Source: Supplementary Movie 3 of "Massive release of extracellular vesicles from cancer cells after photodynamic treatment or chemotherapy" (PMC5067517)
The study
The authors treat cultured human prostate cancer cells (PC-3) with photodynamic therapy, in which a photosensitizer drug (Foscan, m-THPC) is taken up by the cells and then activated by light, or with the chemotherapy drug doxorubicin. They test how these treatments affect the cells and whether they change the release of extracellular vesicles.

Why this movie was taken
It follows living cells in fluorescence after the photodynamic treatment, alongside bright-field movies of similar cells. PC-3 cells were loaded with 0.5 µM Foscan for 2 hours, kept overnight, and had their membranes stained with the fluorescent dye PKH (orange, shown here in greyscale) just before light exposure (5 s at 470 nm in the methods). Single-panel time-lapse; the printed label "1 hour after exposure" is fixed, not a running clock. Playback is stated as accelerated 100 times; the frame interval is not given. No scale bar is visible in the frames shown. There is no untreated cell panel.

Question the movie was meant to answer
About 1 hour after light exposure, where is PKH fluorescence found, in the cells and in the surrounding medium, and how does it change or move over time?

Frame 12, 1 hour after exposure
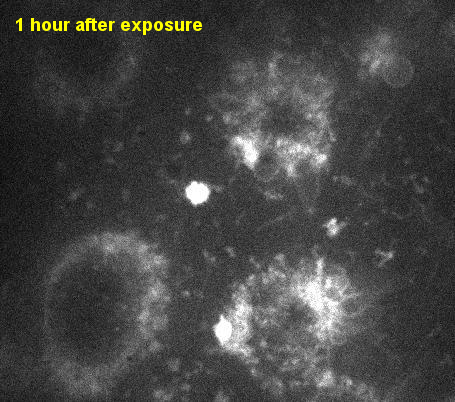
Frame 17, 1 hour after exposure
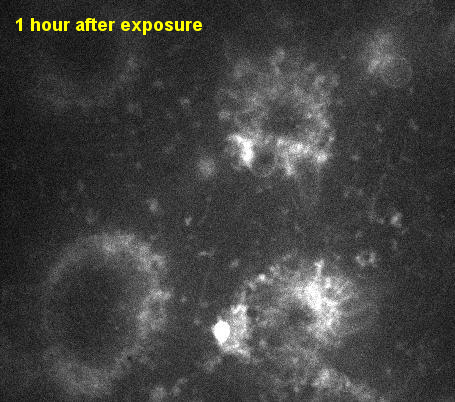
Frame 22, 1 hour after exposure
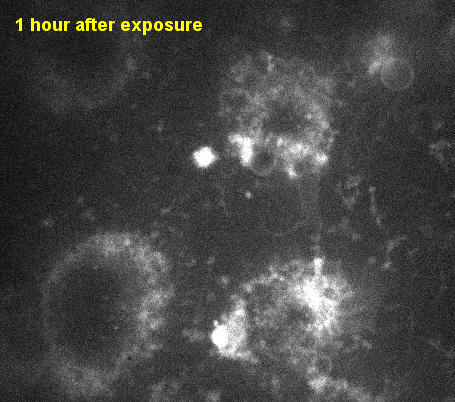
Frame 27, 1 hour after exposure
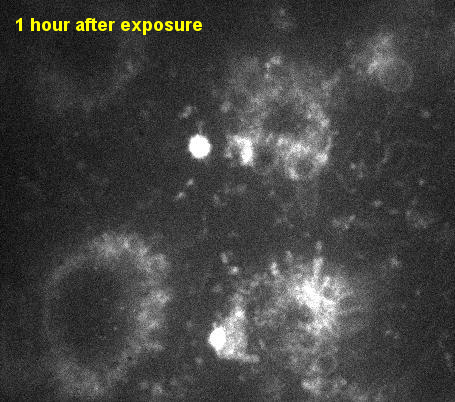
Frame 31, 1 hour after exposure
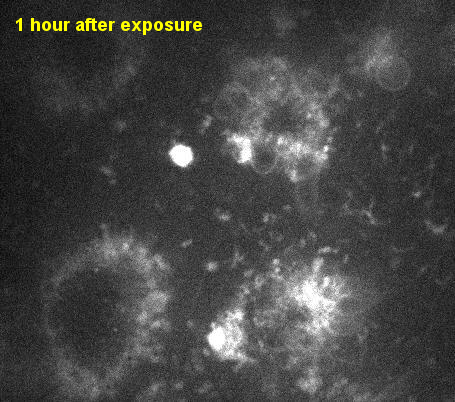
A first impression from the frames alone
A diffuse granular edge becomes a beaded arc, and beads later lie outside it. Seen: this edge resolves into a row of bright beads around frames 16-21 over a dimmer cell interior. By frames 26-33 puncta of similar brightness lie along and just outside the arc. Inference: the membrane rim may be pearling and loosening beads, which would make an extended edge, rather than large blebs, a source of vesicles. Known: membrane tubes can pearl when tension or cortical support changes. No scission is resolved, and particles from the medium could stick to the edge instead.

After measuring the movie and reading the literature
Flickering beads line one treated cell's edge
In one of three measurable light-treated cancer cells, one edge carries a restless row of small bright dots throughout the movie; a short stretch of it sharpens midway, but no dot could be followed leaving, so vesicle release from this edge is not shown.

Missing first: no untreated PKH cell, no protein membrane marker, no imaging fast enough to follow a free particle. So neither the cause of the beads nor their release can be tested here.

The question is whether a diffuse cell edge breaks into beads that come loose, a second route of vesicle release after photodynamic damage.

The beads are real, in one cell of three. The edge between lobe and spike of the lower cell carries small bright dots. One 15-degree stretch sharpens: rim over interior goes from about 1.1 in frames 1-10 to 1.44 in frames 16-21, interior flat. I chose that stretch after seeing the profile. Across the whole arc the ratio and bead count do not change (5.8 and 5.83 per frame), though contrast rises; the stretch beside it falls. Nor was the edge diffuse before: rim flicker is 13.2 in frames 1-10, 11.6 in 15-22 and 13.0 in 26-33, against 3-7 at the rims of the other two cells and 3.5-4.7 at the opposite rim of the same cell. The transition seen in stills is mostly a restless row becoming clearer in one place.

Are the dots attached? In part. Rim spots are re-found in the next frame in 53 of 149 cases, against 22% for positions shifted along the edge; spots just outside in 3 of 50, no more than chance. Some rim dots are therefore held or slowed, but most exchange. Flicker just outside this edge is also high in some epochs, so visiting particles remain a serious rival.

Do beads come loose? Not shown. Density 2-14 px outside in frames 26-33 (1.52 per 1000 square px) equals frames 1-10 (1.49) and is near that of the medium (1.26); it is 2.06 in the last frames, untested. Of 11 outside spots only about three have a nearest earlier spot near the rim. Because free spots cannot be linked, release is not excluded either.

The source paper supplies the likely identity: electron microscopy at the same dose, one hour after light, shows small vesicles clustered at the membrane. Supplementary Figure 3, from this movie, marks large blebs, not this arc. What remains new is the live flicker at one edge of one cell. Beaded membranes giving vesicles are known in dying monocytes; PKH26 can form vesicle-like particles.

Observation partly confirmed; pearling and release undetermined; interest low.

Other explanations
1) Particles from the medium visit or stick to this edge, about 0.2. For: medium full of spots, most rim spots exchange between frames, flicker outside the edge is nearly as high in some epochs, and the flickering edge is the one facing the particle-rich gap. Against: rim spots are brighter (27.2 vs 16.9) and re-found more often than free ones.
2) Rim pearling then loosening of beads (first reader), about 0.1. For: local contrast rise; TEM buds. Against: no tube seen breaking into beads; beads present from frame 1; no outside rise in frames 26-33; of 11 outside spots there, only about 3 (all frames 32-33) have a nearest earlier spot at or beside the rim, 3.2-8.1 px away. Release is not excluded: free spots are re-found no more than by chance, so a departing bead could not be linked.
3) Moving granules or endosomes at the cell margin, about 0.15. For: granules are peripheral and the flicker peaks 4-10 px inside the mask edge. Against: deeper cytoplasm, and granular margins of the other two cells, are quiet.
4) Focus or noise alone, about 0.05. Against: local, three to four times dark noise.
PKH26 aggregates could feed rival 1 (PMC12087298).

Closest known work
Nearest: PMC5067517 (source, opened). Same cells; TEM buds at the membrane and live large blebs. What is left beyond it is only the live flicker and partial holding of spots at one edge of one cell.
PMC4490561 (opened, passages): apoptotic monocytes form long beads-on-a-string protrusions that fragment into 1-4 µm bodies; same idea of beads giving vesicles; differs in cell type, in long protrusions rather than a rim, and in visible fragmentation.
PMC6461924 (opened, passages): live blebbing and EV shedding in HT-1080 cells, with shed vesicles binding neighbours; different stimulus.
PMC7230754 (opened, passages): PDT makes ovarian cancer cells release EVs; passages read show no edge imaging.
PMC12087298 (opened, passages): PKH26 forms dye-protein particles indistinguishable from EVs.
PMC5033606 (abstract only): tetherin keeps exosomes clustered on HeLa cells; a lead, not tested.
PMC5533874 (abstract only): surface bulges on stem cells lasting 10-20 min.

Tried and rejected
Steepest-gradient edge failed in frame 33, replaced by a sliding-median mask. First rim band (-9..1 px) saw no sharpening but missed the peak at -12..-8 px; the null was withdrawn for 125-140° only. Injected beads in that band: 45-72% recovered; four rim-bright beads raised SD from 9.9 to 13.0, so only large gains are excluded. First persistence null (15%, distant frames) was too lenient and replaced by the same-depth null (22%). 'Flicker confined to a narrow band' in my first draft was too strong and is narrowed. Backward tracking is uninformative about origin. Upper-cell rim contrast also rises late (7.7 -> 9.5), so a change in rim graininess is not special to this arc. Frame interval could not be read.

